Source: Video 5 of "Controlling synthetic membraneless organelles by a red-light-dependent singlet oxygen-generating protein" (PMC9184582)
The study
The authors build synthetic membraneless organelles from a recombinant protein, RMR (a tyrosine-rich mussel foot protein domain, Mfp-3, between two disordered RGG domains), which forms droplets (condensates) in solution at room temperature. They add WSCP, a plant chlorophyll-binding protein that makes singlet oxygen when illuminated, and test what light does to the condensates.

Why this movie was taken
To illuminate one chosen condensate while a neighbour serves as a comparison. This is a cell-free sample with 1 µM WSCP; a companion movie uses 5 µM. Two condensates are held by dual-beam optical tweezers (1064 nm, 80 mW) and seen in live camera bright-field, grey scale, with no fluorescent marker. The left condensate (Trap 1) also receives a focused triggering laser (532 nm, 2.5 mW); the right one (Trap 2) does not. Scale bar 5 µm. No clock is printed; the frame interval and the moment the triggering laser is switched on are not stated.

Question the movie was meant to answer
Does the appearance of the irradiated condensate change compared with the non-irradiated one, and if so, where and how quickly?

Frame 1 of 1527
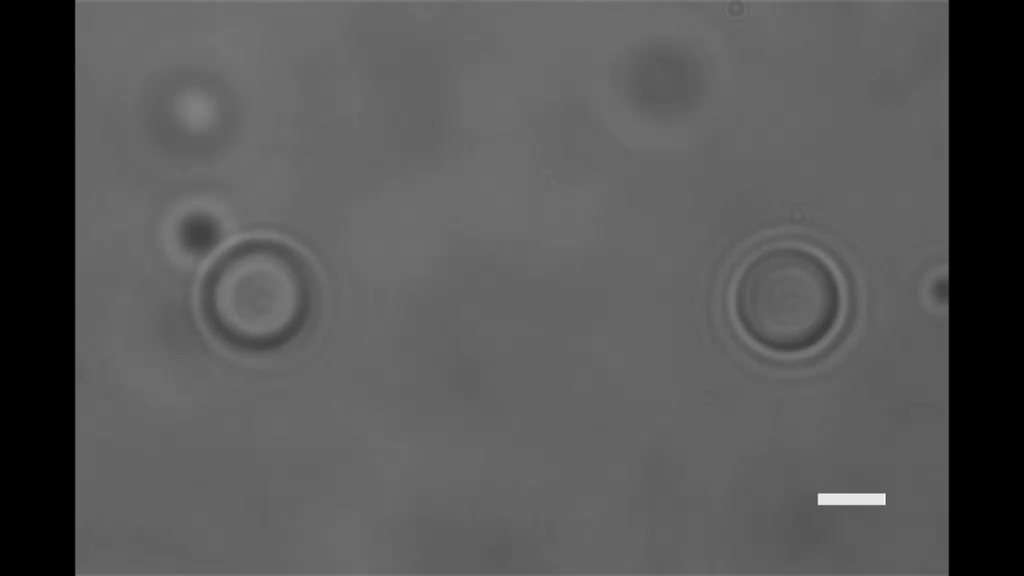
The two trapped spheres are condensates of RMR protein, each about 8 µm across, in which many weak contacts between the disordered RGG domains and the tyrosine-rich Mfp-3 segment hold a protein-dense phase apart from the dilute solution. Their smooth, round outlines fit liquid droplets shaped by surface tension, although a single frame cannot show that they flow. The denser protein bends light more than the solution does, which gives the bright-field contrast and lets the tweezers hold them.

WSCP carries chlorophyll, which when excited can pass energy to dissolved oxygen and make singlet oxygen. This species travels only a short way before it decays, so its chemistry should stay near where it is made. Tyrosine is a likely target, and oxidative crosslinking between RMR chains could stiffen or restructure the droplet; local heating is an alternative to keep in mind. The neighbour in Trap 2 controls for trapping alone.

At this point both condensates look intact, with fairly even interiors and no vacuole or aggregate. The thicker rim in Trap 1 probably reflects a different focal height, so later changes must be judged against each droplet's own start. Untrapped droplets drift out of focus, one beside Trap 1. Nothing yet shows a response to light.

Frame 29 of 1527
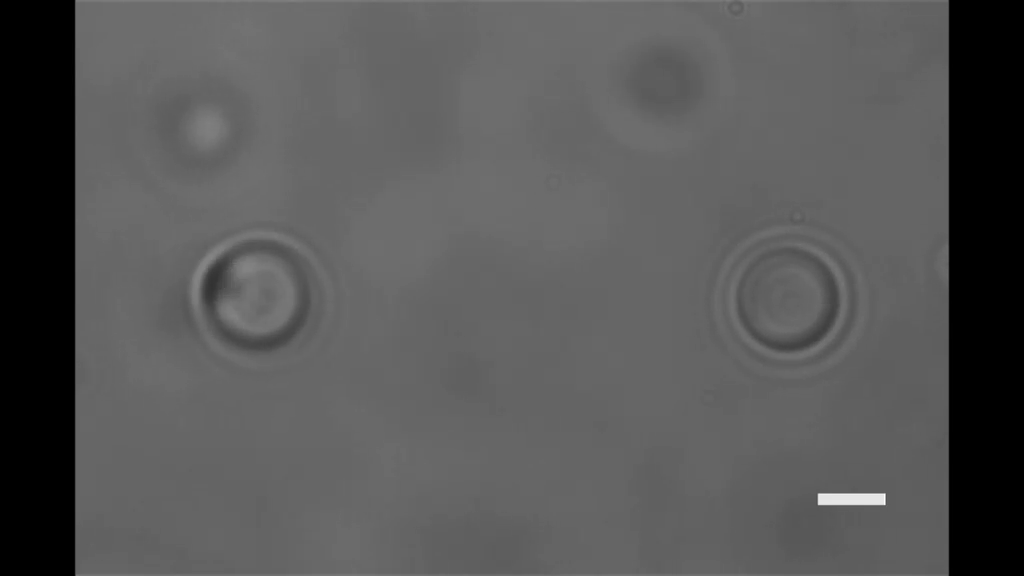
The Trap 1 condensate is being joined or overlapped by the small untrapped droplet beside it, so its new dark patch is not a sign of light-driven chemistry. The small droplet barely shifts at first, then moves inward more quickly from about frame 20. By frame 29 it lies within the large condensate's outline, darkening the side it came in from. The late speed-up suggests that the trapping beam is pulling in this protein-dense droplet, although drift or diffusion could also carry it there.

Whether the two have fused is unclear. The small droplet began out of focus, so it may sit above or below the large one and only be seen through it. No neck or bulge appears at the rim, and the large outline stays round. Merging liquids should soon blend into one even interior, whereas a stacked droplet should remain a distinct shadow.

The Trap 2 condensate is unchanged, and neither droplet shows vacuoles or a general change in texture.

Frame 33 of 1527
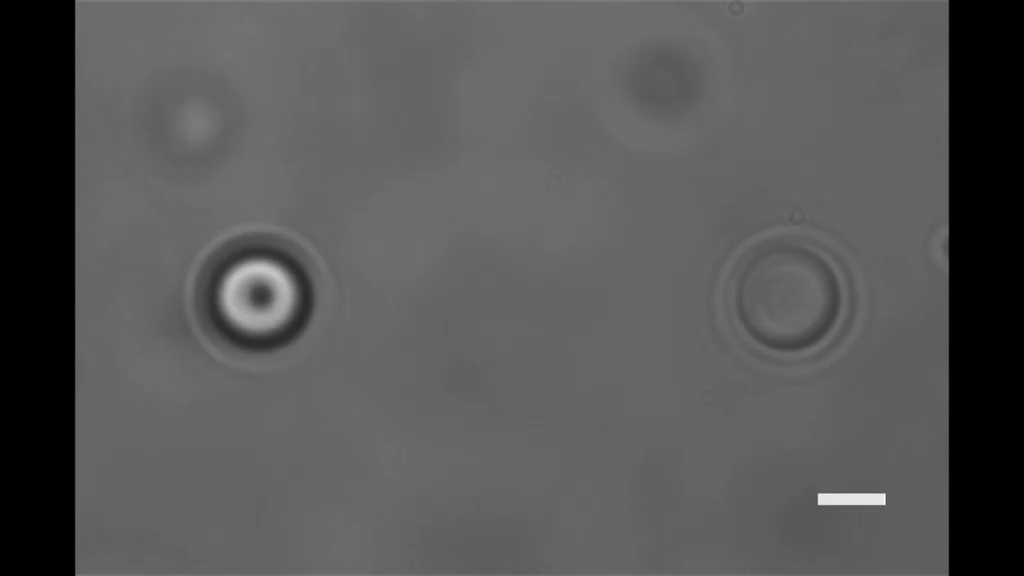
The small droplet has probably been drawn onto the axis of Trap 1, where it either lines up above or below the large condensate or fuses with it. The shadow at the side is gone within one recorded frame, replaced by a dark centre, a bright annulus and a thick dark rim. By frame 33 the annulus is brighter and narrower and the centre softer, so the assembly is still settling, probably along the beam axis.

Two aligned protein-dense bodies act as stacked lenses, and a fused droplet shifted in height could give a similar pattern. The dark centre therefore need not be a vacuole or a protein-poor core. The outline stays round with no neck, so fusion is unproven.

Light-triggered restructuring or heating cannot be excluded, because the laser's start is unknown. However, the change directly follows the small droplet's arrival, making capture the simpler explanation. The Trap 2 condensate keeps its even interior, but it captured no droplet, so it does not separate these causes.

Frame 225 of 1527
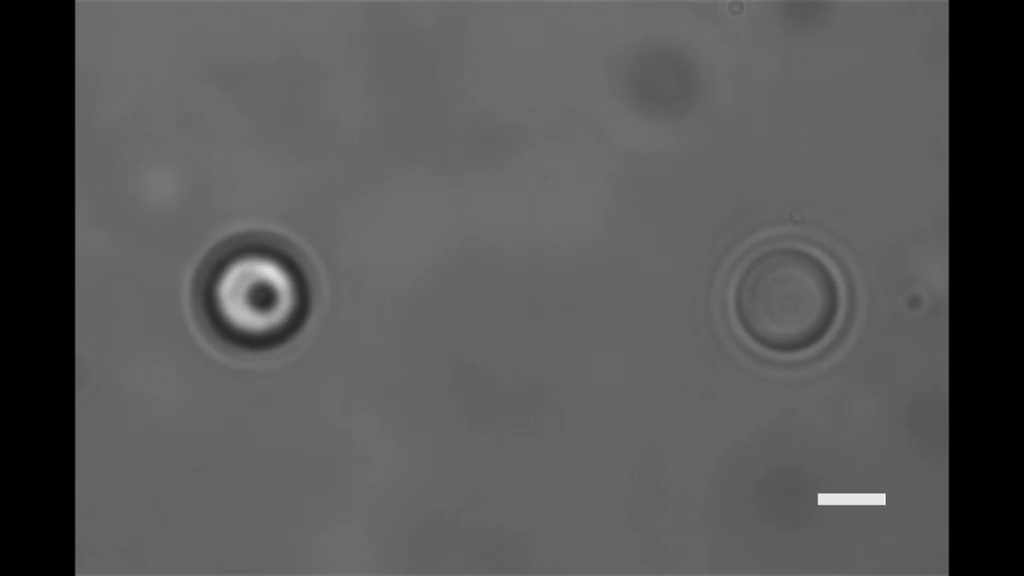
The Trap 1 condensate takes in a second body and then keeps the resulting ring and core instead of relaxing into an even liquid. A faint shadow, probably an RMR droplet, sits against its lower outer side, darkens the rim there by frame 85 and is gone at frame 91. In the same few frames the core darkens and moves to about 0.7 µm off centre. Capture is therefore the simplest cause of the new core, as it was for the first one.

After this arrival the core and outer size barely change, so no large swelling or protein loss is evident. The annulus does change, with no further body visibly arriving: faint brighter and darker sectors appear in it after about frame 120 and strengthen by frame 225. Slow restructuring by singlet oxygen chemistry or heating could do this, as could bodies settling within the trap.

The Trap 2 condensate keeps its even interior, which argues against a change throughout the sample. Another out-of-focus droplet is drifting closer to Trap 1.

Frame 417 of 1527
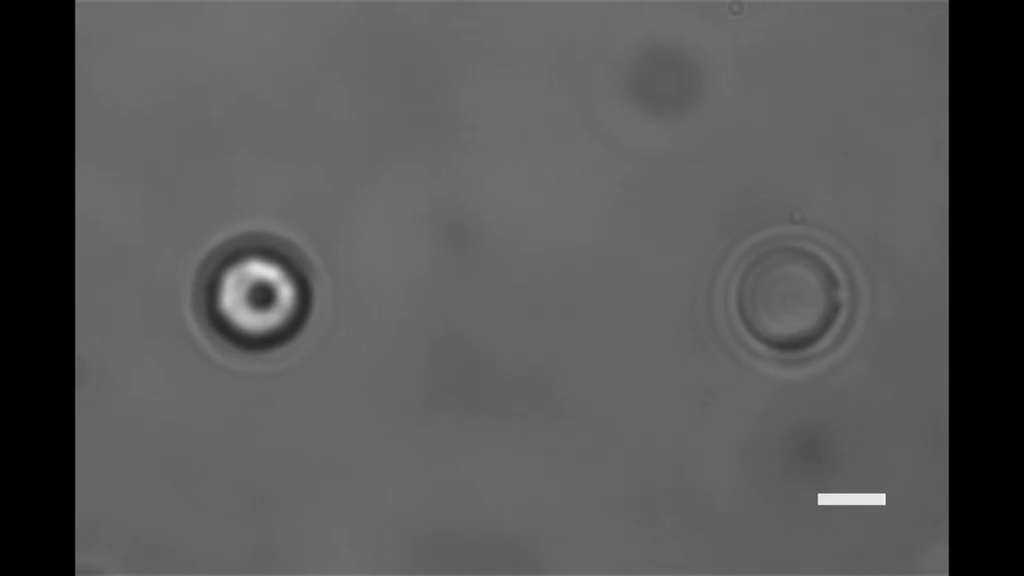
The Trap 1 condensate becomes progressively patchier while no body visibly reaches it, which makes this the best candidate so far for a light response. Its annulus breaks into fixed bright and dark sectors and looks angular; this fine structure more than doubles between frames 225 and 417, although overall contrast and outer size hold. The sectors turn together by roughly 25 to 30° anticlockwise until about frame 350 and then partly back, keeping their spacing, so they behave like parts of one stiff body. The core does not turn with them, so it probably reflects the beam or viewing axis more than a structure in the protein. Crosslinked RMR would behave this way; heating, or slow settling of the captured bodies, could also contribute.

The Trap 2 condensate stays smooth inside. A tiny body reaches its rim region by about frame 289, shifts along it and leaves a notch, so it has probably stuck or only partly merged. A blurred larger body also closes in from below that side and merges with the rim's shadow by about frame 400.

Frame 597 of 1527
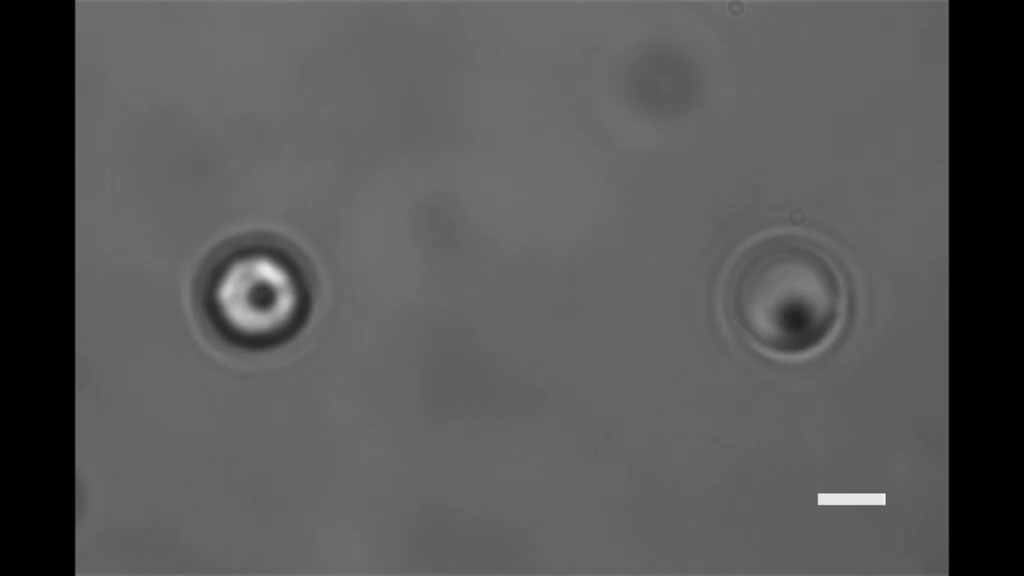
The Trap 2 condensate captures two bodies in this interval, probably RMR droplets, so a dark off-centre core can form without the triggering laser. The body at its lower rim moves inside the outline by frame 421, and a thick rim with a dark core forms by 424. This pattern then fades within about 45 frames, leaving an even interior apart from the small notch. The simplest reading is that a small droplet merged into a still-liquid condensate, although a return to the original height would also remove the lensing.

A second out-of-focus body lingers below, closes in after about frame 535 and lies within the outline by frame 597. Its late acceleration again fits pulling by the trapping beam, and the round outline shows no neck.

Trap 1 keeps its core, and its sectored annulus sharpens only slightly more, so the patchiness is levelling off. Trap 2 is a useful control: capture produces a core there, on the same side as Trap 1's core, but it has not left lasting sectors in the interior.

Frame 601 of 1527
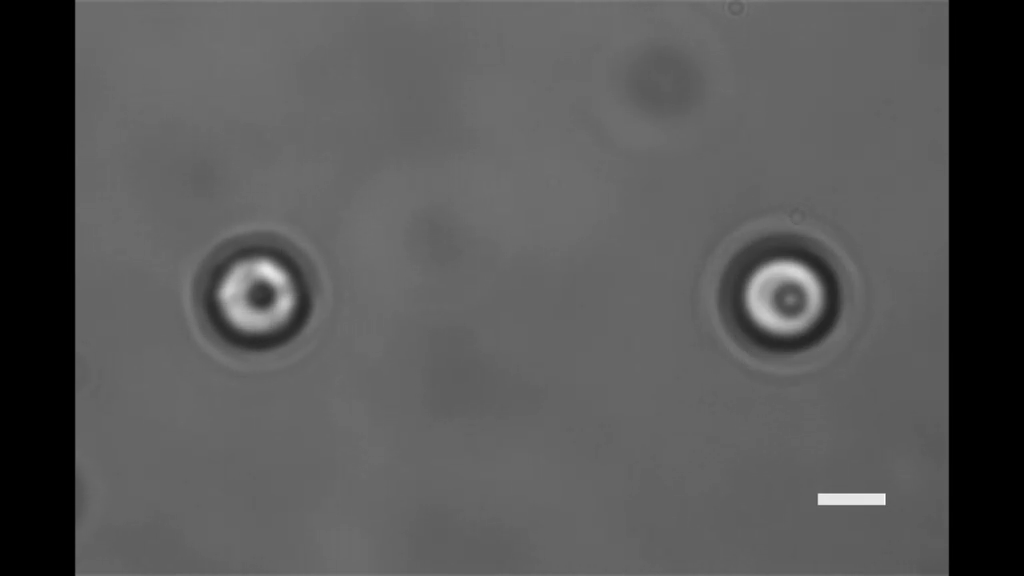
The Trap 2 condensate now repeats the change seen earlier in Trap 1, without the triggering laser. Within four frames, the captured body's dark shadow moves from the side toward the middle. The even interior gives way to a thick dark rim, a bright annulus and a small, slightly off-centre core. The captured body, probably an RMR droplet, has likely been pulled toward the trap axis, pushing the large condensate to a new height as the two share the beam.

This is strong evidence that capture and realignment, rather than singlet oxygen chemistry, can produce Trap 1's ring-and-core pattern. The outline stays round with no neck, so stacking and fusion remain unresolved.

Trap 1 is essentially unchanged. Its annulus is patchy while Trap 2's is smooth, but Trap 2's pattern is only just formed. If Trap 2 stays smooth over a similar period, the patchiness would be a better candidate for a light effect than the core.

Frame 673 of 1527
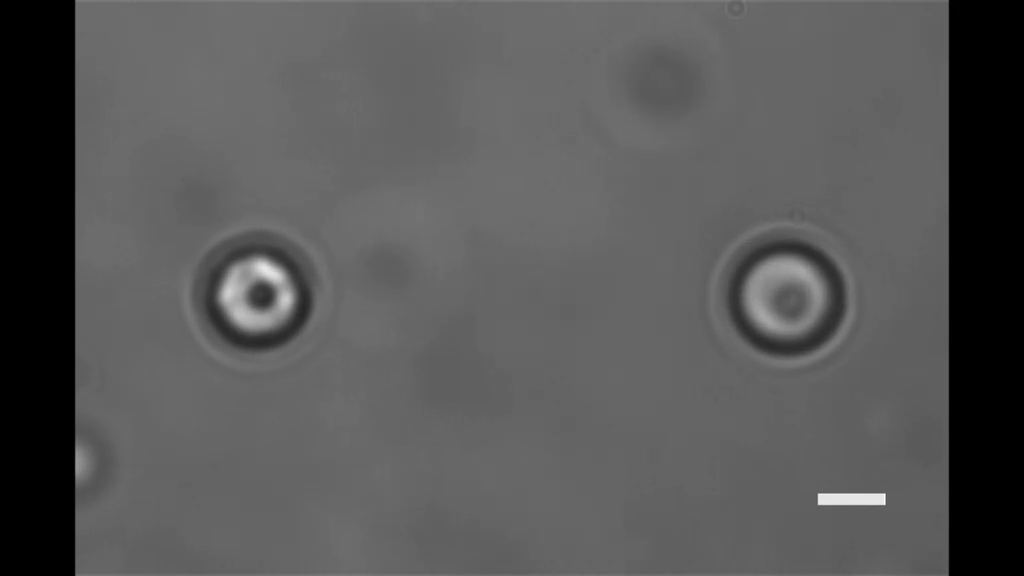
The Trap 2 condensate is relaxing after its larger capture, while Trap 1 holds a fixed structure. In Trap 2 the annulus gradually dims and widens, the dark rim thins, and the off-centre core fades to a faint, blurred disc; roughly a third of its interior contrast is gone by frame 673. The captured body may be slowly blending into the liquid, but a slow height change of the pair along the beam would also weaken the lensing, and the slightly smaller outer halo fits that. The decay is slower than after Trap 2's earlier, smaller capture, as expected if more protein has to be absorbed.

Trap 1 behaves differently: its ring and core have lasted hundreds of frames after two captures with little loss of contrast. Capture therefore explains how such a pattern begins, but not why Trap 1 keeps it. Locally stiffened, crosslinked protein could resist relaxation, although a different droplet size or stacking height could too. Trap 1's sectored annulus has levelled off and barely changes here.

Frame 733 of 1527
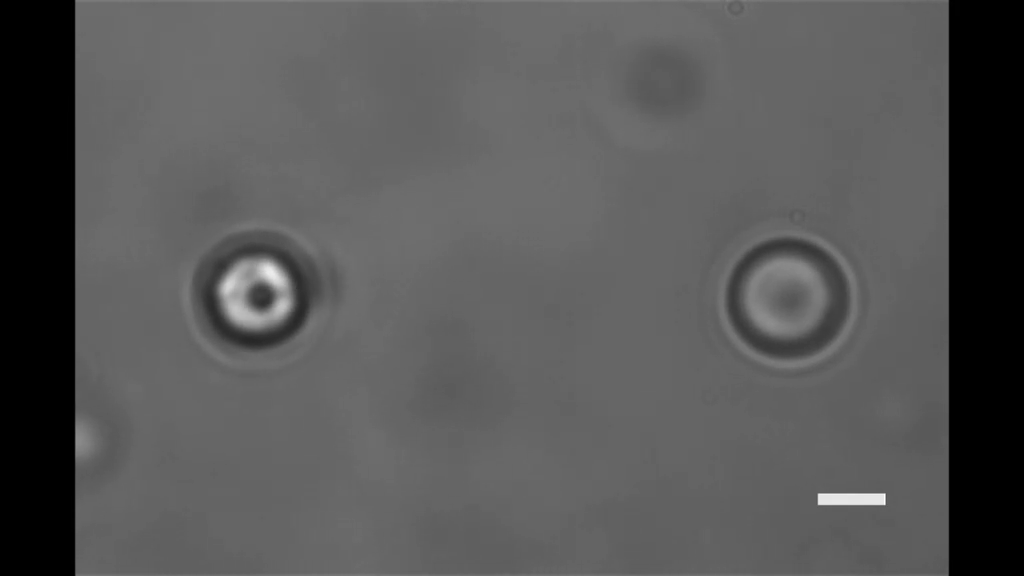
The Trap 2 condensate keeps relaxing toward an even interior, while Trap 1 starts drawing in another body. In Trap 2 the annulus dims further, the rim lightens, and the core loses its edge, becoming a soft, more central shading by about frame 703. The dark outline also widens slightly. Blending of a captured RMR droplet into a still-liquid condensate would explain both the fading and the added size, but a height shift along the beam could change the apparent edge too, so fusion is favoured without being proven.

Trap 1's core and patchy annulus stay fixed, so the contrast in persistence between the two condensates grows. That is compatible with stiffened, crosslinked protein in Trap 1, or with a captured droplet that has simply not fused.

An out-of-focus body, probably an RMR droplet, nears Trap 1 from the side facing Trap 2, darkens, and overlaps its rim by frame 733. Its capture would confound Trap 1's next changes.

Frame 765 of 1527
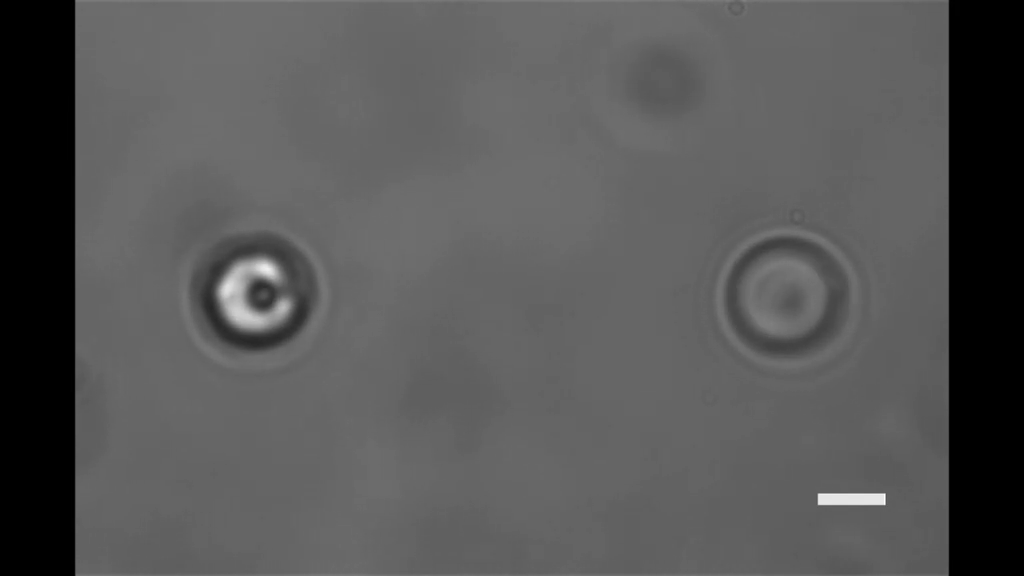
The Trap 1 condensate has now captured the approaching body, probably an RMR droplet, but the pair settles into a lopsided arrangement rather than one even liquid. The body darkens the rim facing Trap 2 at frame 738. By frame 744 its separate shadow is gone, the bright annulus is broken on that side into a C shape, and a pale speck appears in the core. This arrangement then holds to frame 765, so the change was quick and followed contact, which points to capture rather than gradual singlet oxygen chemistry.

The older sectors on the far side of the annulus survive the arrival, so the newcomer adds to a pattern that was already there. It may be stacked off axis, partly merged, or stuck to a stiffened surface; the round outline cannot separate these.

The Trap 2 condensate goes on relaxing. Its rim contrast fluctuates, probably from small height shifts, but the interior keeps growing more even at the same gradual pace, which favours continued blending without proving it.

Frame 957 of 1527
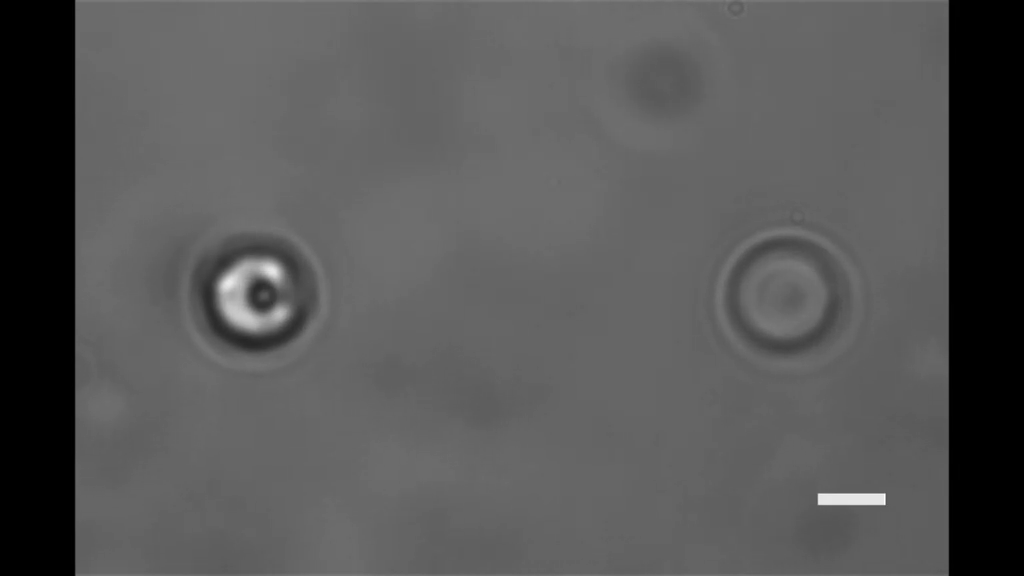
The Trap 1 condensate keeps its lopsided arrangement, with no visible progress toward an even liquid. The pale speck and C-shaped annulus keep their form, with the gap still facing Trap 2, but they are not strictly locked: the whole pattern rocks by about 20°, clockwise toward frame 900 and back by 957, with its sectors keeping their spacing. Parts that swing together like this are probably joined or held in line by the beam. Stiffened, crosslinked protein could behave this way, and so could unfused droplets stacked in one trap; stability alone does not show that singlet oxygen acted.

The Trap 2 condensate finishes most of its relaxation. Its interior becomes nearly even by about frame 850, with only a faint core left, which fits a captured droplet absorbed by a liquid. Its rim fades toward frame 925 and partly recovers by frame 957; this reversal fits small height shifts better than protein loss or gain.

A blurred body lingers beside Trap 1's outer side but has not visibly joined it.

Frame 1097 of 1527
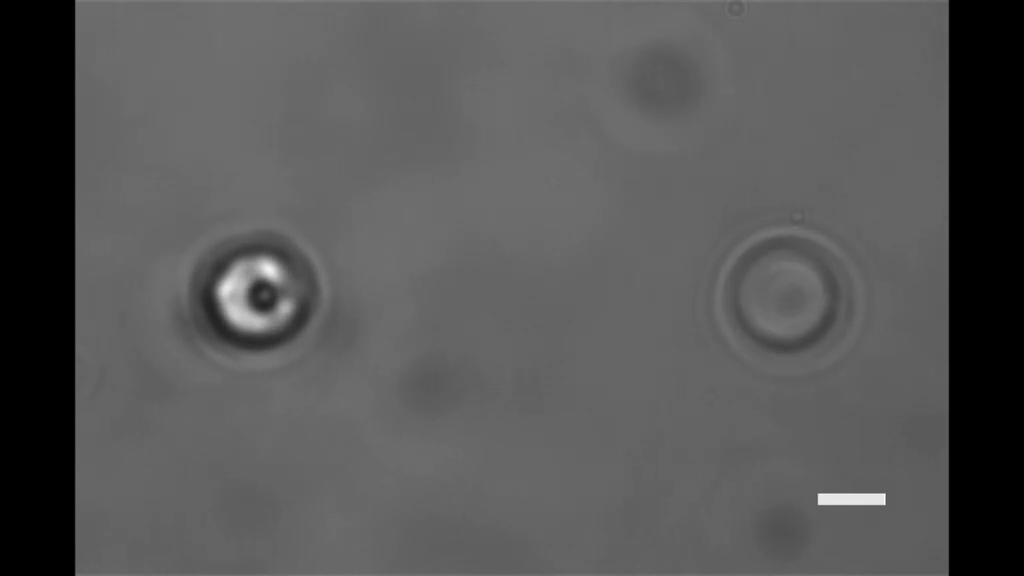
The Trap 1 condensate keeps its internal arrangement while out-of-focus bodies gather around it, so no new light response is evident. Its core, pale speck and C-shaped annulus keep their form, and the pattern swings about 20° anticlockwise as a unit near frames 1060 to 1075 before swinging partly back, as expected for parts that are joined or held together. The blurred shadow on its outer side fades after frame 1004, and another appears lower on that side by frame 1074; this is probably one body moving around the condensate.

Two more bodies, probably RMR droplets, drift in from the side facing Trap 2, and by frame 1097 the nearer lies close to Trap 1's rim. Their movement is slow, without the late acceleration seen before earlier captures. A droplet near the bottom of the field moves the same way, so weak sample flow is likelier than optical pulling over that distance, though heating near Trap 1 could also drive flow.

The Trap 2 condensate keeps a faint off-centre core, and its rim contrast only fluctuates.

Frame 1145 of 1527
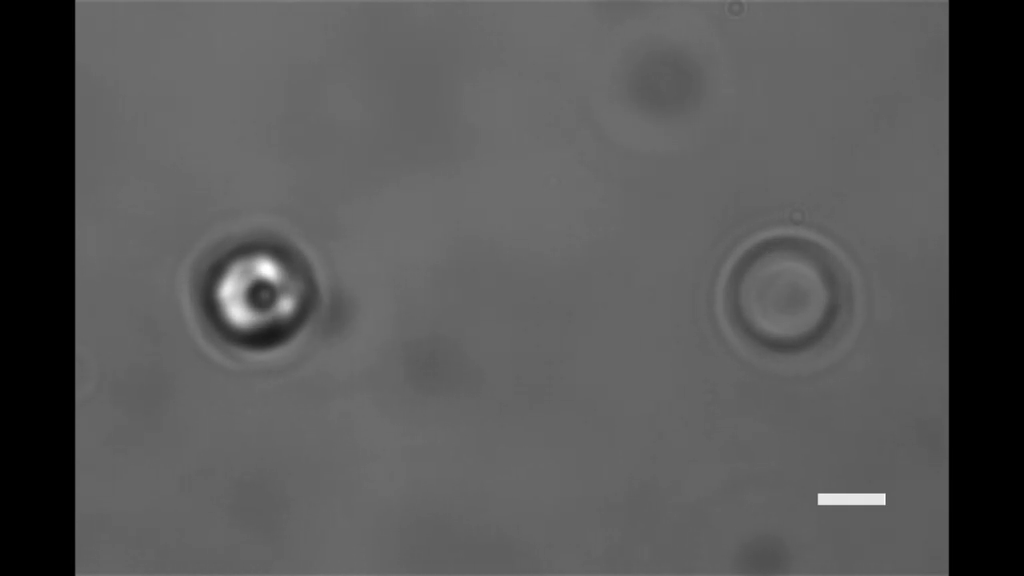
The Trap 1 condensate takes on another body, probably an RMR droplet, and its internal arrangement shifts after contact rather than spontaneously. The shadow on its outer side darkens the rim by frame 1105, then slides around the lower edge, where the outline bulges at frame 1113. By frame 1121 the bulge is gone, a dark crescent lies inside the outline, and the annulus is cut short there. The core stays put but looks paler, and this arrangement holds to frame 1145.

The brief bulge is the best sign so far of contact at the surface. Its loss could mean merging, or a shift above or below the condensate; the lasting crescent shows that any mixing is incomplete. Stiffened protein could slow mixing, but light need not be involved.

Another body creeps up to the rim facing Trap 2, while its more distant neighbour makes little net progress. This weakens my suggestion of a shared flow and favours local pulling or diffusion. The Trap 2 condensate is essentially unchanged.

